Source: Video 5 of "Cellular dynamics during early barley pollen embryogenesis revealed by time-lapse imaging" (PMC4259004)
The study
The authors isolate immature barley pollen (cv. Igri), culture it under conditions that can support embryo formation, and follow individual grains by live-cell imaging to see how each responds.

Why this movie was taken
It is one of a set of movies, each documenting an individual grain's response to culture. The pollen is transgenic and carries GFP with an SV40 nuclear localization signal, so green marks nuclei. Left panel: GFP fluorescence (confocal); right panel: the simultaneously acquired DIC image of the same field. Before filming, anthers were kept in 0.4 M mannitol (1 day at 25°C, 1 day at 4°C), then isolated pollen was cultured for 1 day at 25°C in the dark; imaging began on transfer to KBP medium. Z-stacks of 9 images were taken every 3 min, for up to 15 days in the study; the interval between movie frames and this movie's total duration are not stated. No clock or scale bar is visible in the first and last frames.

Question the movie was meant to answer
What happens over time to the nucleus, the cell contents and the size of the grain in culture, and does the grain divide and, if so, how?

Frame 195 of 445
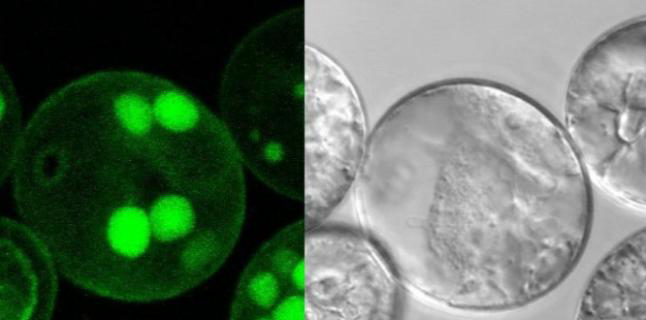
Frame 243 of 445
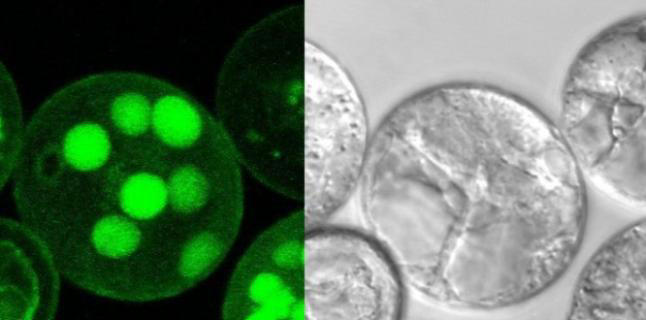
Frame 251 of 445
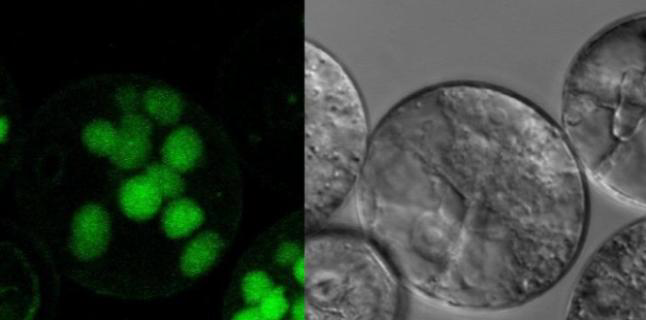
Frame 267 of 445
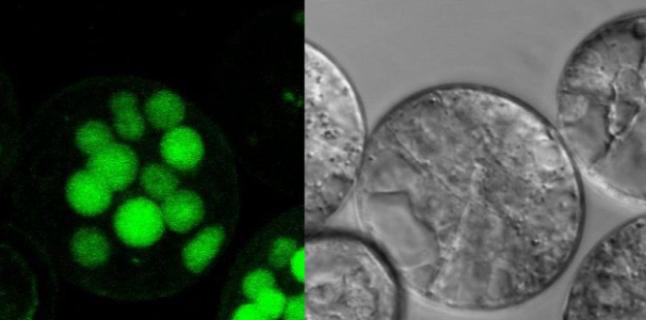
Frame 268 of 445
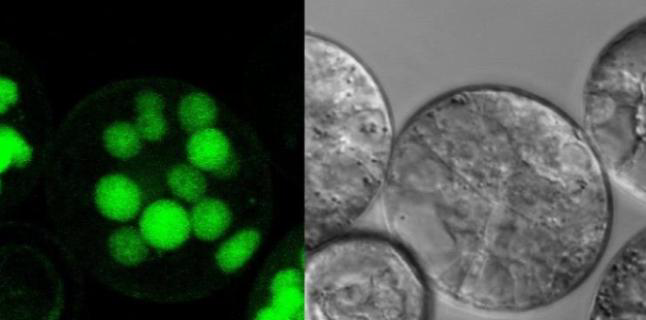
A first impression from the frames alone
One sub-lineage appears to complete two nuclear cycles while its cousin pair completes one. Seen, with timings from the notes: four vegetative-like nuclei arise at about 193. The lower pair divides at 213-215, and three of its four daughters divide again at 236-237. The upper pair stays undivided until 245, enlarging meanwhile (229, 242). The faster intervals are strikingly similar (168 to 191, 192 to 213, 215 to 236), whereas the upper interval is more than twice as long. The two upper nuclei differ visibly in size and brightness yet open together. Inference: an early lineage difference in cycle length, perhaps from unequal inheritance of cytoplasm or vacuole, position, or an extra DNA replication. It could be an early regional polarity in the embryogenic structure.

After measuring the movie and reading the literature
Half a barley pollen embryo divides more slowly
In one cultured barley pollen grain, two sister nuclei split within one movie frame of each other, but one sister's two daughters then divided only once while the other sister's daughters divided twice in a row; the cause was not tested.

The cause of what follows is untested: one grain, projections only, no volumes, no DNA content, no second type IV movie. One control speaks against the simplest cause: in movie 8 a walled sister pair (1 of 1) still enters mitosis together.

What is seen is firm. After an asymmetric first pollen mitosis, the generative-like nucleus stays idle while the vegetative-like nucleus divides at frame 168. Its daughters enter mitosis almost together, upper at 191 and lower at 192, giving two upper and two lower nuclei by 194. The lower two divide at 213-215, and all four of their daughters at 236-237 (three) and 242 (one). Both upper nuclei stay undivided until 245. Upper interval: 54 frames; lower: 21-27. Figure 4 time stamps imply about 24 min per frame, so about 21.5 h against 8-11 h.

Artefacts were checked. Green panels 243 and 250 are misplaced near-copies of 235, and gain drops at 244, but the order of events stands. A lower daughter slides beneath the upper pair at 218-227 and comes out at 228, so fusion or a hidden upper division is unlikely.

Why the cousins differ is inference. DIC shows a boundary around a small, cytoplasm-rich upper-right region from frames 193-200, while the lower nuclei roam a large vacuolated space. The upper nuclei show little net growth for 20-35 frames and then enlarge, which suggests an early lag more than extra DNA replication; but the plateau is noisy, and one upper nucleus ends larger than one of the lower pair did. Synchrony within the lower group is imperfect, and no upper slowness is visible in the cycle before. Chance variation or damage in one cell remains a serious rival (0.35 against 0.45). Lasting slowness after 247 could not be settled.

Elsewhere, 0 of 3 opened movies repeats the two-versus-one count. In movie 2 sisters drift apart by about six frames and later by more than 40, so strict synchrony is not general.

The source paper prints the asynchrony without remark in the parts read: Figure 4K shows two upper and four lower nuclei, under a legend calling the mitoses synchronized. The nearest opened paper reviews two-domain cereal pollen embryos, with barley's small domain tied to the generative cell. What is left as new is the timing of a split within the vegetative-like lineage, in one grain.

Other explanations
1) Chance variation, or stress or imaging damage in one cell, 0.35. For: n = 1; desynchrony also in movie 2; one lower daughter late. Against: 2 of 2 upper nuclei are delayed alike and open in the same frame.
2) Extra DNA replication in the upper pair, 0.10. For: upper-right nucleus reaches 2372 px, above the lower-right nucleus before its division (2149). Against: it is below the lower-left (2519), the upper-left reaches only 1743, and enlargement is late. DNA content is unmeasured and much GFP is saturated.
3) Fusion in the upper pair, 0.05. For: a third nucleus overlaps it at 219-227 and fusion is common in these cultures. Against: it emerges at 228 and four lower nuclei are counted at 229-235.
4) Missed upper division or swapped identity, 0.04. For: projection, about 24 min sampling, overlap at 219-227. Against: other divisions leave small paired daughters for many frames; none seen here.
5) Uneven or shuffled frames, 0.01. Both pairs share every frame, and the misplaced panels (243, 250, 407, 421) do not set the order.

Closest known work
Nearest opened: PMC3747321 (passages), review: young cereal structures inside the pollen wall often have two domains, small dense cells and larger cells; in maize the large domain is coenocytic, vacuolated and divides synchronously (cites Testillano 2002, not opened); in barley the small domain is associated with repeated division of the generative cell. Same: a dense region beside a large vacuolated one. Different: here both derive from the vegetative-like nucleus, followed live, while the generative-like nucleus stays single. Left as new: the nucleus-by-nucleus timing, two cycles against one, in 1 grain.
PMC4259004 (source, opened): same grain, called synchronized.
PMC7648746 (opened by keyword): Brassica live imaging; the keyword search gave no passage on division synchrony.
PMC6478688 (not opened, abstract): unequal divisions promote variable cycle times in MDCK cells and E. coli.
PMC11843592 (not opened, abstract): Brassica time-lapse of embryogenic types.

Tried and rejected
Frame shuffling as cause: image correlation found misplaced green panels, ordering unaffected. Fusion or hidden division of the upper pair at 218-227: followed frame by frame, rejected because the visiting nucleus re-emerges. Ploidy from nuclear area: inconclusive, leaning against. Persistence of the slow clone after 247: looked for, not resolved. Wall alone as cause: counted against by movie 8. Brightness comparison not used because of saturation and the gain change at 244. Not possible here: volumes, DNA content, more type IV grains.

